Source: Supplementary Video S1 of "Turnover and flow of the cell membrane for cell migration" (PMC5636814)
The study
The authors use Dictyostelium discoideum amoebae (strain AX2) to ask how the cell membrane behaves during migration. They image cells flattened under a thin agar block, and in other experiments follow fluorescent lipid dyes in the membrane.

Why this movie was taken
It is an example of the agar-overlay recordings used for measurements of cell surface area, volume, velocity and circularity. The cells are at the pre-aggregation stage (kept in non-nutrient salt solution for about 3–5 h) and express GFP-ABD, the actin-binding domain of filamin fused to GFP, a marker of actin filaments (green). No drug is mentioned. Each frame is a 3D view rebuilt from a deconvolved z-series (six planes, 0.3–0.5 µm apart). Single panel, 10 s between frames, 100 frames; the printed clock runs from 0 to 990 sec. No scale bar is visible in the frames supplied. The field of view was changed whenever the cell migrated out of it, so sudden jumps in position can be due to the stage. Other cells may enter the field.

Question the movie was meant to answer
How do the shape, position and overall size of a cell behave over time under agar, and where is the actin marker?

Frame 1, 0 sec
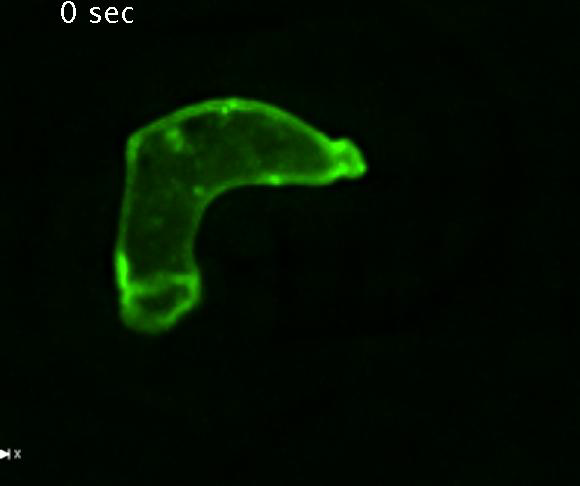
A single Dictyostelium amoeba, starved to the pre-aggregation stage, is crawling in the narrow space under agar. Such cells normally move by polymerising actin at the front, or by blebbing, where pressure pushes membrane off the cortex, while myosin II contracts the rear and sides. A lipid bilayer stretches only a few percent before tearing, so large shape changes need membrane drawn from folds or exchanged by endocytosis and exocytosis; cells flattened under agar show no wrinkles in electron microscopy (PMC7156592), which favours exchange. GFP-ABD reports actin filaments, though in polarised starved cells filamin probes favour the rear and side cortex and can miss front actin (PMC2275727). The membrane is inferred from the cortical outline.

The cell is already elongated and sharply bent, with a continuous actin cortex around a dim interior. Actin is concentrated at both ends. The broad lower end carries a rounded cap with an actin rim, separated from the cell body by an actin band. This could be a bleb that has rebuilt its cortex or a pseudopod built on top of the old cortex, a pattern this probe also shows in ordinary protrusions (PMC2275727). The narrow opposite end finishes in a small, intensely labelled knob, probably a contracted tail, though a small protrusion is possible. One frame cannot settle which end leads. Scattered actin spots may be endocytic patches or substrate-contact foci.

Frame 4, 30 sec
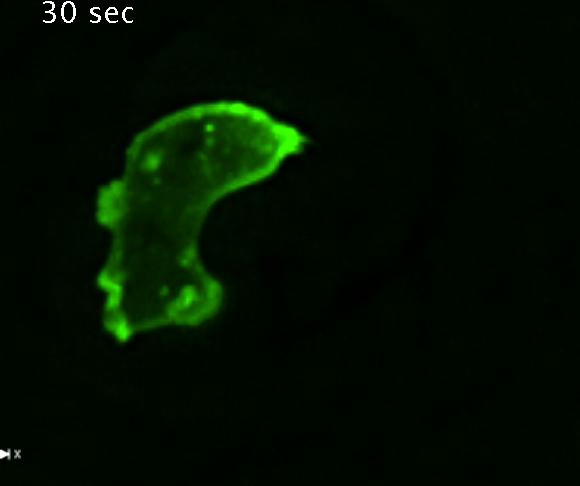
The cell is pulling in its rear while spreading new protrusions at the other end, which settles its polarity: the narrow end is the tail. That end draws steadily toward the bend while the bend itself hardly moves, so this is true retraction. Its knob condenses into a solid actin plug with fine spikes, probably retraction fibres left at adhesions, and the nearby cortex thickens, as expected if myosin II is contracting there (myosin is not labelled).

The front advances little but widens. The actin band persists at 10 s and is gone by 20 s, while the outer rim remains; this fits an old cortex dismantled behind a new protrusion. The same order is known with this probe in ordinary protrusions (PMC2275727), so it does not single out a bleb. Actin-rich bumps then grow along the outer flank, one well behind the front, and look more like small pseudopods or ruffles than fresh blebs. The inner front corner swells into a lobe enclosing a curved actin structure, possibly an endocytic cup. Shortening the tail should free membrane, which these protrusions may take up.

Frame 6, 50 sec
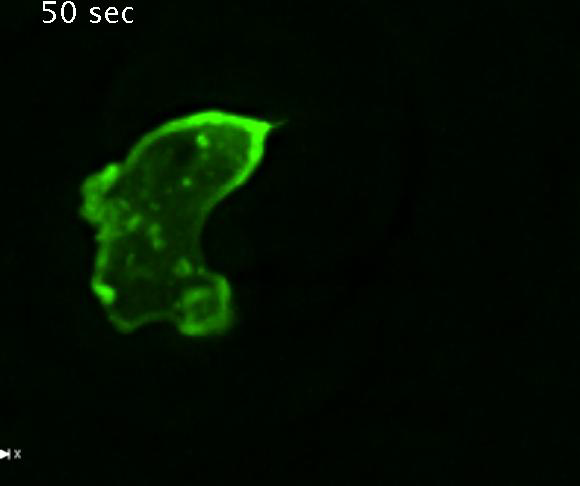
The cell is still contracting its rear while competing protrusions decide where it goes next. The tail retracts further, and its actin plug disperses into a thick cortical band wrapping a now blunt end and the outer arc of the rear. One thin fibre trails from the tip, which strengthens the retraction-fibre reading. Contraction is probably now spread over the whole rear cortex instead of focused at the tip.

The cell expands sideways more than straight ahead: the outer-flank protrusion broadens and pushes outward, and the flank below it fills out. The old front edge instead turns concave between its corners, and its actin-rich outer corner fades. Actin spots multiply inside near the active flank, perhaps endocytic patches or substrate-contact foci.

The inner lobe enlarges, and its compact actin body at 40 s gives way to a ring-like outline by 50 s. This fits an opening macropinocytic cup, but actin bordering the base of a growing protrusion could look alike; uptake is not shown.

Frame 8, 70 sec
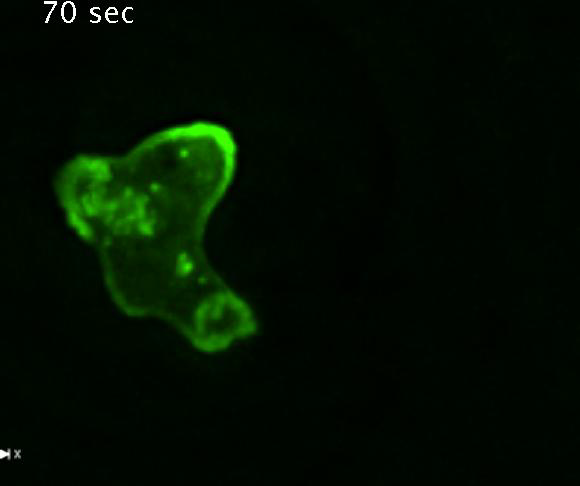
The cell is dividing its effort between two rival fronts, at the outer flank and the inner lobe, while its rear keeps contracting. The tail shortens and rounds up, and its trailing fibre is gone by 70 s, consistent with release of the last adhesion. The rear cortex remains the most actin-rich, but its band thins along the inner side and stays thick around the tip, so contraction may be narrowing again.

The outer-flank protrusion pushes outward behind a broad actin rim, while spots behind it gather into a meshwork. This could be ventral actin foci or folded ruffles, which the 3D view cannot separate. Between the fronts, the old leading edge loses its bright actin corner and smooths into thin cortex, as if polymerisation there has been switched off, probably through competition for shared components.

The inner lobe extends away on a tapering neck, carrying its actin ring at the tip. The ring is clearer at 70 s but has not shrunk, so a macropinocytic cup remains possible without evidence of closure.

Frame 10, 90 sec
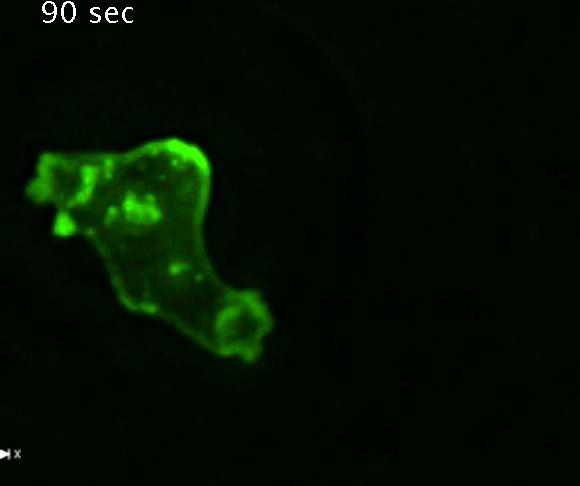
The cell is stretching between its two rival fronts, and neither has won. The outer-flank protrusion extends fastest and narrows, while the inner lobe also advances, its ragged rim suggesting small ruffles. By 90 s the outer front has an actin band across its base and a dim pocket behind its rim, much like the inner lobe. The lobe's ring moves forward with the tip without closing, so I now favour actin bordering an active front, perhaps a cup or a basal actin wave as known in *Dictyostelium*, over completed uptake.

Part of the outer rim separates by 80 s into a compact actin knob that stays put as the front passes it, probably a stalled pseudopod or fold held by adhesion. The ventral meshwork condenses into a clump at nearly the same place, which fits substrate-anchored foci, though folds remain possible.

The tail keeps retracting, and its thick actin band shortens toward the tip, supporting more focused contraction there and probably releasing membrane for both fronts.

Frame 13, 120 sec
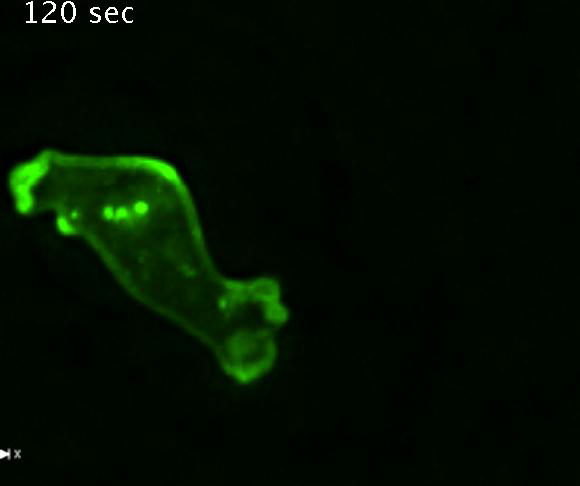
The cell is now being pulled taut between its two fronts as the rear collapses into its side. From 90 to 120 s it lengthens by about a fifth while the area inside its outline changes by under 2%, so it is being redistributed rather than enlarged. The former tail sinks to a low shoulder, and the opposite old leading edge loses its corner and straightens, probably under cortical tension. The rear actin band thins and spreads along the upper margin, so the focusing of contraction at the tip that I suggested earlier has not lasted.

The outer-flank front takes apart its basal actin band, fragmented at 100 s and gone by 120 s, while its rim condenses into a dense cap. This repeats the early sequence at the first front and fits removal of old cortex behind a new protrusion, whether pseudopod or bleb, or a passing actin wave. The inner front instead splits: its ring stays with one lobe, partly filling in by 120 s, while actin knobs form another. Closure of a cup remains unproven.

The ventral clump resolves into three round foci that stay nearly fixed, as does the stalled knob, strengthening the case for substrate anchorage over folds.

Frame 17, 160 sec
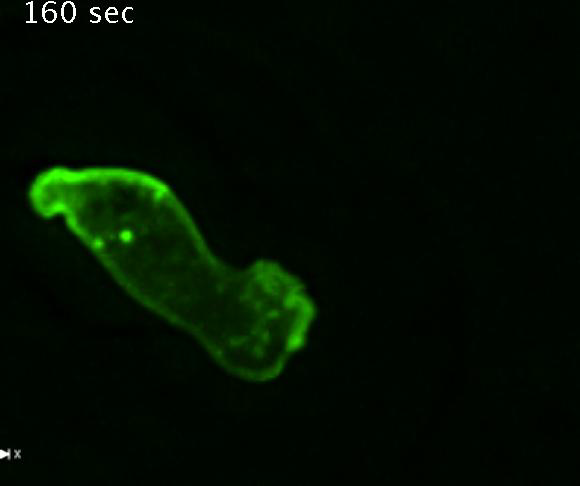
The cell resolves its tug-of-war: the inner front wins and the outer-flank front becomes the new tail. The losing front creeps outward until it reaches the edge of the view at 130–140 s, so its turning point is only approximate, then reverses, moving fastest between 150 and 160 s as it rounds into a stub with a thick actin cortex continuous with the upper margin. This suggests protrusive actin giving way to a contractile cortex, so the dense cap at 120 s may already have been an early stage of that switch. Myosin is not labelled.

At the winning front, the two lobes join into one broad edge by 150 s. The lower lobe's ring fills and disperses, while a ring in the upper lobe persists to 150 s, then breaks into mottled actin. No vesicle is seen moving inward, so these were more likely transient cups or ruffles than completed uptake.

Only one of the three foci survives, and it drifts, while the flank knob sinks away. This weakens my case for fixed substrate anchorage; this probe also coats vesicles about to be exocytosed (PMC2275727), which would wander like this. Membrane released by the retracting end could help supply the new front.

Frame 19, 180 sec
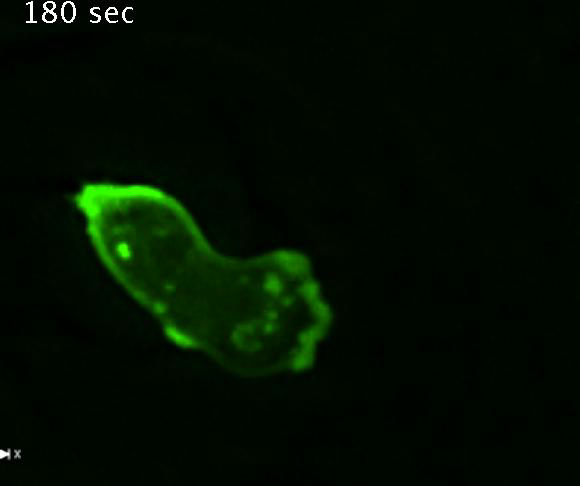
The cell now works as a single polarised unit, its new tail shortening faster than its front advances, so the body becomes more compact. The stub collapses quickly by 170 s into a dense actin knob, then retracts more slowly with a fine point trailing from its tip, probably a retraction fibre slowing it. Actin also thickens along the lower flank, so the contractile-looking cortex now covers both sides of the rear.

That flank cortex ends in a patch that condenses and bulges slightly by 180 s, next to much thinner cortex ahead. It could be cortex bunched by contraction or a small side protrusion; the thin margin does not balloon outward, which argues against a bleb there.

The front edge becomes a broad, scalloped actin rim, consistent with ruffling. Behind it, mottled actin resolves into foci and a small ring, perhaps a ventral actin structure or an internalised cup, though no closure is seen. The bright rear focus wanders rather than following the tail, so it could be a mobile actin-coated vesicle.

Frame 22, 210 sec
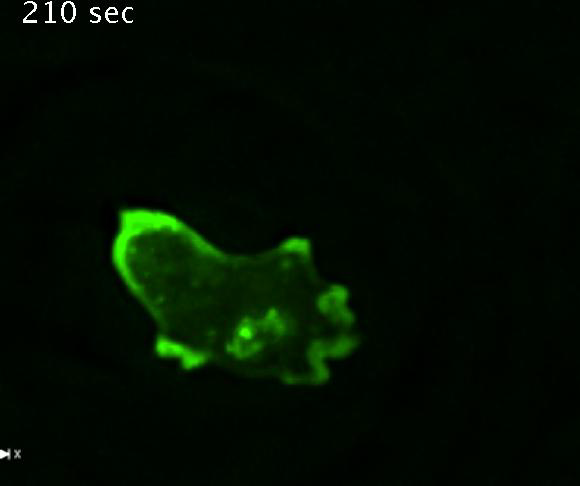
The cell is moving forward in steps, its rear releasing while its front breaks into several small protrusions. The tail tip slows to about half its earlier pace between 180 and 190 s, then pulls in about twice as fast by 200 s and loses most of its point. This partial stick-then-slip fits an adhesion giving way. The thick rear actin then forms a blunt crescent, as expected of a contracting cortex.

The scalloped leading edge separates into lobes: the middle and lower ones advance as ruffles, while the upper corner stalls under a compact actin cap, joined to them by thin cortex. The flank patch grows into a two-knobbed projection that stays nearly in place as the rear passes, so I now favour a small, perhaps adherent side protrusion over bunched cortex.

The internal ring enlarges into a beaded, irregular patch but also stays put, favouring a ventral, substrate-linked actin structure. A bright focus appears beside the flank at 190 s and at the ring by 200 s. If it is the former rear focus, it crossed about a third of the cell's length in 10 s, which suggests active vesicle transport, but 10 s sampling cannot prove identity.

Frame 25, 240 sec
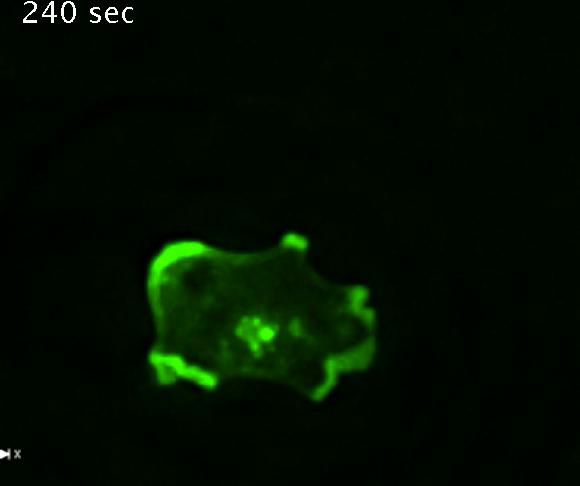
The cell is hauling its rear forward against points that seem pinned to the substrate, so its body shortens and becomes almost rectangular. The rear retracts steadily, loses its remaining point by 230 s and rounds under a thick actin crescent, consistent with contraction after the last tail adhesion let go. A small dim round area opens just inside that crescent by 240 s, perhaps a filling contractile vacuole, which other work places at the rear of migrating cells (PMC9344532); no membrane marker tests this. The flank projection and the front's actin-capped corner barely move, and thin cortex bows inward between such corners, as expected of tensioned membrane and cortex hung between anchors. The projection lengthens slightly, looks pleated and now forms a rear corner, but cells flattened this way show no membrane wrinkles (PMC7156592), so I would not call it a membrane store.

The middle front lobes join into one curved rim that advances mainly by 220 s, then stalls and flattens. The lower corner briefly rounds around a dim pocket at 230 s, perhaps a small bleb or pseudopod, before narrowing to an actin-rich point.

The beaded internal patch keeps its place but contracts by 240 s, while its bright focus drifts forward through it and enlarges. Slow drift within a nearly fixed patch suits a vesicle near ventral actin, but offers no support for rapid transport.

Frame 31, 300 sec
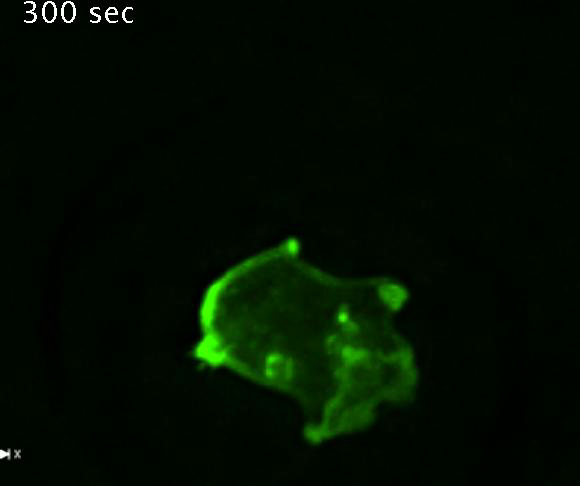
The cell is giving up a rear foothold while its front spreads into a broad actin sheet and veers toward one side. The pleated flank projection holds until about 260 s, then folds back and shortens into the rear, becoming a dense knob with fine spikes by 300 s. The spikes are probably retraction fibres, so the projection was a temporary anchor. The dim round area beside the rear crescent is gone by 260 s, as expected if a contractile vacuole has emptied. The side knob stays put but shrinks.

The leading edge fills out by 260 s, then divides: actin leaves the stretch beside the upper corner, which remains an isolated cap, while the lower part advances with a mottled, ridged meshwork behind it. This fits ruffles or a ventral actin wave.

The beaded patch largely dismantles between 250 and 260 s, as another appears at the lower flank and becomes a ring. It barely moves while the margin passes outward, so a ventral structure or an open cup remains possible. A bright focus jumps forward by 260 s and briefly has a small companion; if it is the same focus, this revives rapid vesicle transport, perhaps motor-driven along microtubules or actin-propelled.

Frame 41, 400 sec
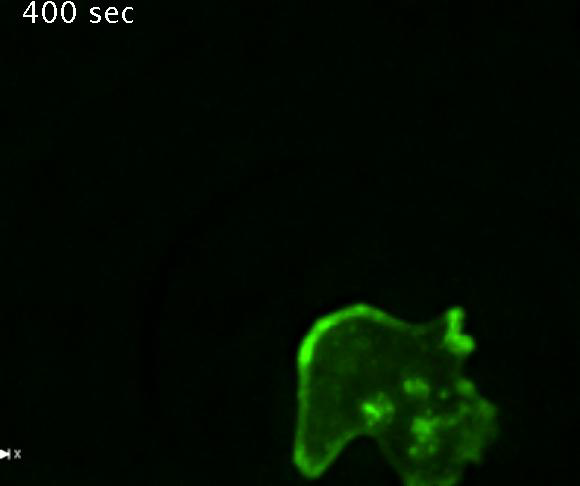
The cell is again choosing between two fronts, and the inner-flank lobe now loses. A cleft splits the broad actin sheet by 330–350 s, leaving a lower lobe with a thick actin cap and a forward front of folded actin ribbons. By 400 s the lobe has lost its cap and drawn back to a blunt point, its cortex merging with the rear's, while the forward front spreads a ruffled sheet. That repeats the earlier switch from protrusion to retraction. The forward front also leaves one corner behind, which condenses from about 370 s into an actin-dense knob on the upper flank, perhaps a stalled lobe.

The former anchors disappear: the upper corner loses its cap by 320 s and is absorbed, and the side and rear knobs flatten into a smooth contractile-looking crescent. A dim round area near the rear is clear at 320–340 s and nearly gone at 350 s, a second appearance that suits a contractile vacuole. The cell meets the edge of the view from 360 s, but the visible outline keeps its area to within about 2%.

A cluster of bright foci holds nearly its place from 320 to 380 s while the cell slides past, then is gone by 400 s as new foci grow nearer the front. This strengthens the ventral, substrate-linked reading and weakens my case for vesicle transport.

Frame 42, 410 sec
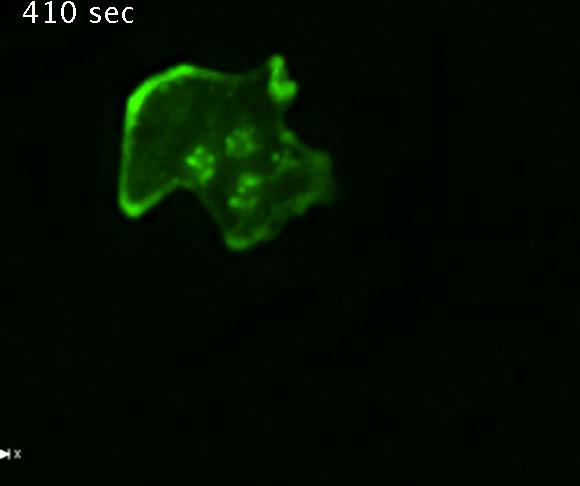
The cell is consolidating its chosen front while the losing lobe keeps shrinking. The field was recentred, so absolute travel is lost, but internal landmarks still show the changes. Measured against the foci and the actin-rich knob on the upper flank, the lobe's tip draws in and the crescent-shaped rear cortex edges forward, so contraction continues there; the farthest part of the front extends by a similarly small amount. The whole outline is visible again and shows no obvious swelling or loss of size.

The mottled actin behind the leading edge thins, leaving a dim zone between the foci and the rim. Actin is probably being dismantled there as polymerisation concentrates at the edge. The three main foci keep nearly the same spacing but open into rosettes of small spots, the upper one spreading most. This fits growing ventral actin assemblies better than single vesicles, although open cups remain possible. The upper knob stays compact and keeps its position relative to them, so it could be a new anchor or stalled fold.

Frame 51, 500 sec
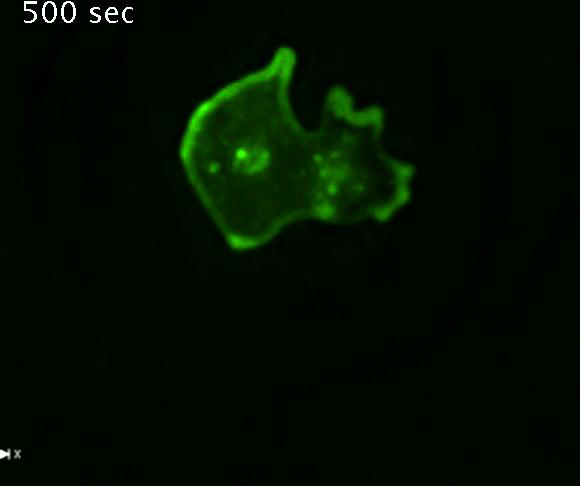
The cell moves as front-first, then rear. A narrow front tongue pushes out fastest until about 440 s, carrying folded actin ribbons behind it. It then slows and widens, while the rear speeds up after 460 s. The losing lobe shrinks to an actin-rich point and is absorbed into a rounded rear by 500 s, completing its switch from front to tail.

The upper knob flattens into a bar, then becomes a spike of cortex. It and the lower corner hold nearly still as the rear advances, so both are probably anchored; smooth margins curve inward ahead of them, pinching a waist behind the front. By 500 s the front splits into actin-rimmed projections separated by thin, concave cortex, so it may be choosing again.

Two rosettes dismantle by 460 s, but the upper one stays put, opening into a ring and partly refilling. This strengthens the ventral reading. A dim round area near the rear cortex, clearest at 460–470 s and gone by 500 s, could be a contractile vacuole that emptied, though no membrane marker tests this.

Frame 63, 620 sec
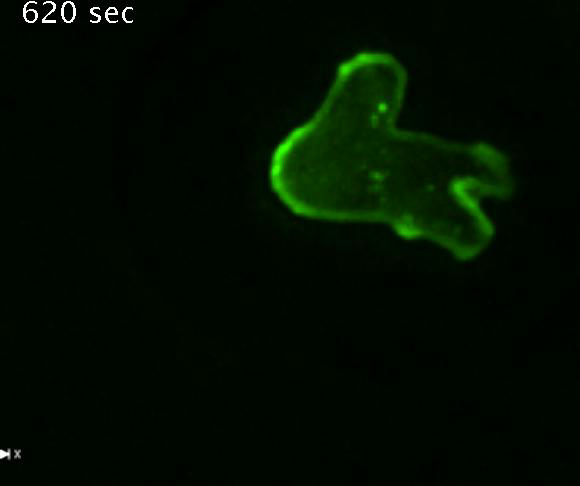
The cell is converting one of its rival fronts toward a rear-like state while the other keeps crawling. The upper projection lengthens until about 580 s behind looped actin, then stalls. Its tip actin gives way by 600 s to thin, smooth cortex and a compact focus deeper in the lobe, which could be an internalised cup or a collapsing ruffle. By 620 s thicker cortex encases the tip, resembling earlier losing fronts.

The forward front advances steadily but divides around an actin-lined cleft. Its two arms outpace the cleft's apex, so it is splitting again.

The rear lags until the upper spike shrinks to a knob and is absorbed by about 560 s. The lower corner then sheds its last small points, and the smooth actin crescent accelerates, as expected after anchors release.

The old rosette condenses to one focus and vanishes by 540 s. Another patch by the lower flank rings, breaks into foci and largely dismantles by 600 s without following the cell, supporting ventral actin.

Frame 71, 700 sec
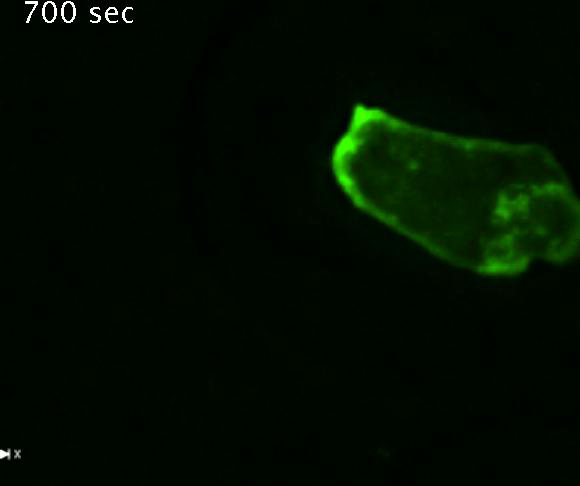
The cell settles on one axis, absorbing its losing projection and healing the split in its front. The upper projection narrows and shortens slowly until 670 s, then collapses by 690 s into a spiky, actin-dense corner beside a brightened rear crescent. This confirms its switch to a contractile-looking tail; the point is probably held by a last adhesion.

The forward arms converge instead of separating, correcting my reading of a lasting split. The cleft narrows as dense actin and beads gather around its apex, its outer end appears bridged by 670 s, and by 690 s a broad lobe with mottled actin behind it replaces both arms. The arms may have fused, trapping fluid much as macropinocytosis does, or simply overlapped and unfolded; only a membrane or fluid marker could tell.

The lower side bump stays nearly fixed and becomes an actin-dense corner, perhaps a new anchor. As the projection and cleft vanish, the outline's length falls by almost a tenth between 620 and 680 s while the area it encloses stays within 1%, so the cell simplifies its shape without shrinking. Membrane from the collapsing projection could supply the new lobe. The front slips out of view only at 690–700 s.

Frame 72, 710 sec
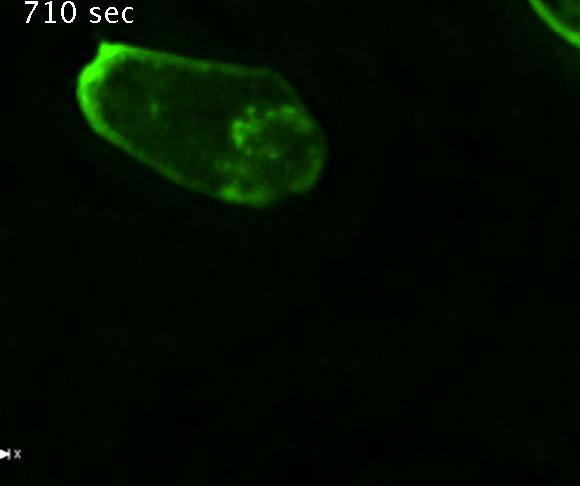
The cell continues along its single axis, drawing its rear up while it smooths and simplifies its front. The field was recentred, so travel cannot be measured, but the tail corner and the rear crescent both sit closer to the actin patch behind the front than they did at 700 sec. The spiky tail corner also shrinks, consistent with the last rear foothold yielding to a cortex that is probably contracting.

At the front, the notch between the lobe and the lower actin-dense corner nearly fills in, and that corner dims and spreads, so it looks less like a lasting anchor and more like a fold being absorbed. The mottled actin breaks into discrete foci, arranged in an arc around a dim zone behind the rim. This may be an actin patch dismantling or a ventral wave opening into a ring; remnants of a closed cup are also possible.

The whole outline is visible again, compact and without obvious swelling. A neighbouring cell enters the new view, well away from this one.

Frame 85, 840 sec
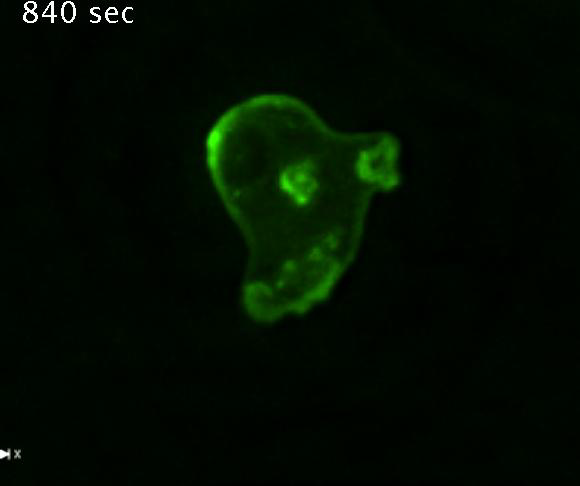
The cell abandons its single axis and splits its front again while its rear keeps contracting steadily. The lower front corner, which I took for a fold being absorbed, instead grows into a projection by 730–750 s. By 780 s one folded actin ribbon lines the front, probably ruffles. It divides by 800 s, leaving thin cortex between a broad lower front, still advancing at 840 s, and an upper projection that slows on a short neck around an actin ring. The ring could be an open cup or a basal band; no closure is seen.

The tail thins to a retraction fibre by 750 s that is gone by 780 s, and the rear rounds up, as expected once that adhesion lets go.

The foci behind the old front rearrange; one diffuse patch at 780 s then condenses almost in place while the rear approaches it, again favouring ventral actin. A dim round area near the rear at 730–750 s fades, then one reappears by 840 s, which suits a contractile vacuole's fill-and-empty cycle, though it is unmarked.

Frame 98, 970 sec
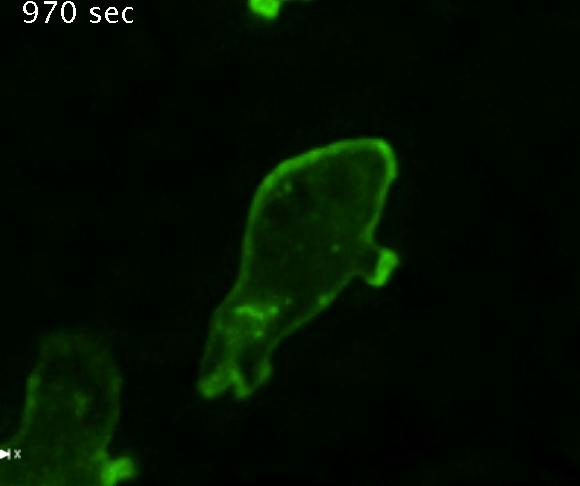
The cell again discards one front: the upper projection becomes part of a contractile-looking rear while the lower front carries it forward. The projection's ring fills with foci by 860 s and its tip flares until about 910 s. By 930 s the neck has broadened and smooth, thin cortex surrounds a compact cluster of foci. Between 940 and 950 s most of that signal leaves the tip and a diffuse patch appears deeper in the cell, dispersing by 970 s. This repeats the inward cluster of the earlier losing front and could be an internalised cup shedding its actin, since this probe stays on macropinosomes for about 42 s on average (PMC2275727); a new patch forming as the old one breaks up is equally possible, and no lumen is seen. Thicker cortex wraps the tip as the bright rear patch spreads along the upper margin to join it, rotating the rear.

The lower front narrows into a neck and advances steadily, its folded actin dividing into small actin-tipped projections around a cleft by 970 s. A new flank knob appears by 940 s and enlarges, probably a small pseudopod. Released membrane could supply both.

The central patch breaks into foci, shrinks to one nearly fixed spot and vanishes by 930 s, again favouring ventral actin. The dim round area disappears by about 880 s, consistent with vacuole emptying. Neighbouring cells enter without touching this one.

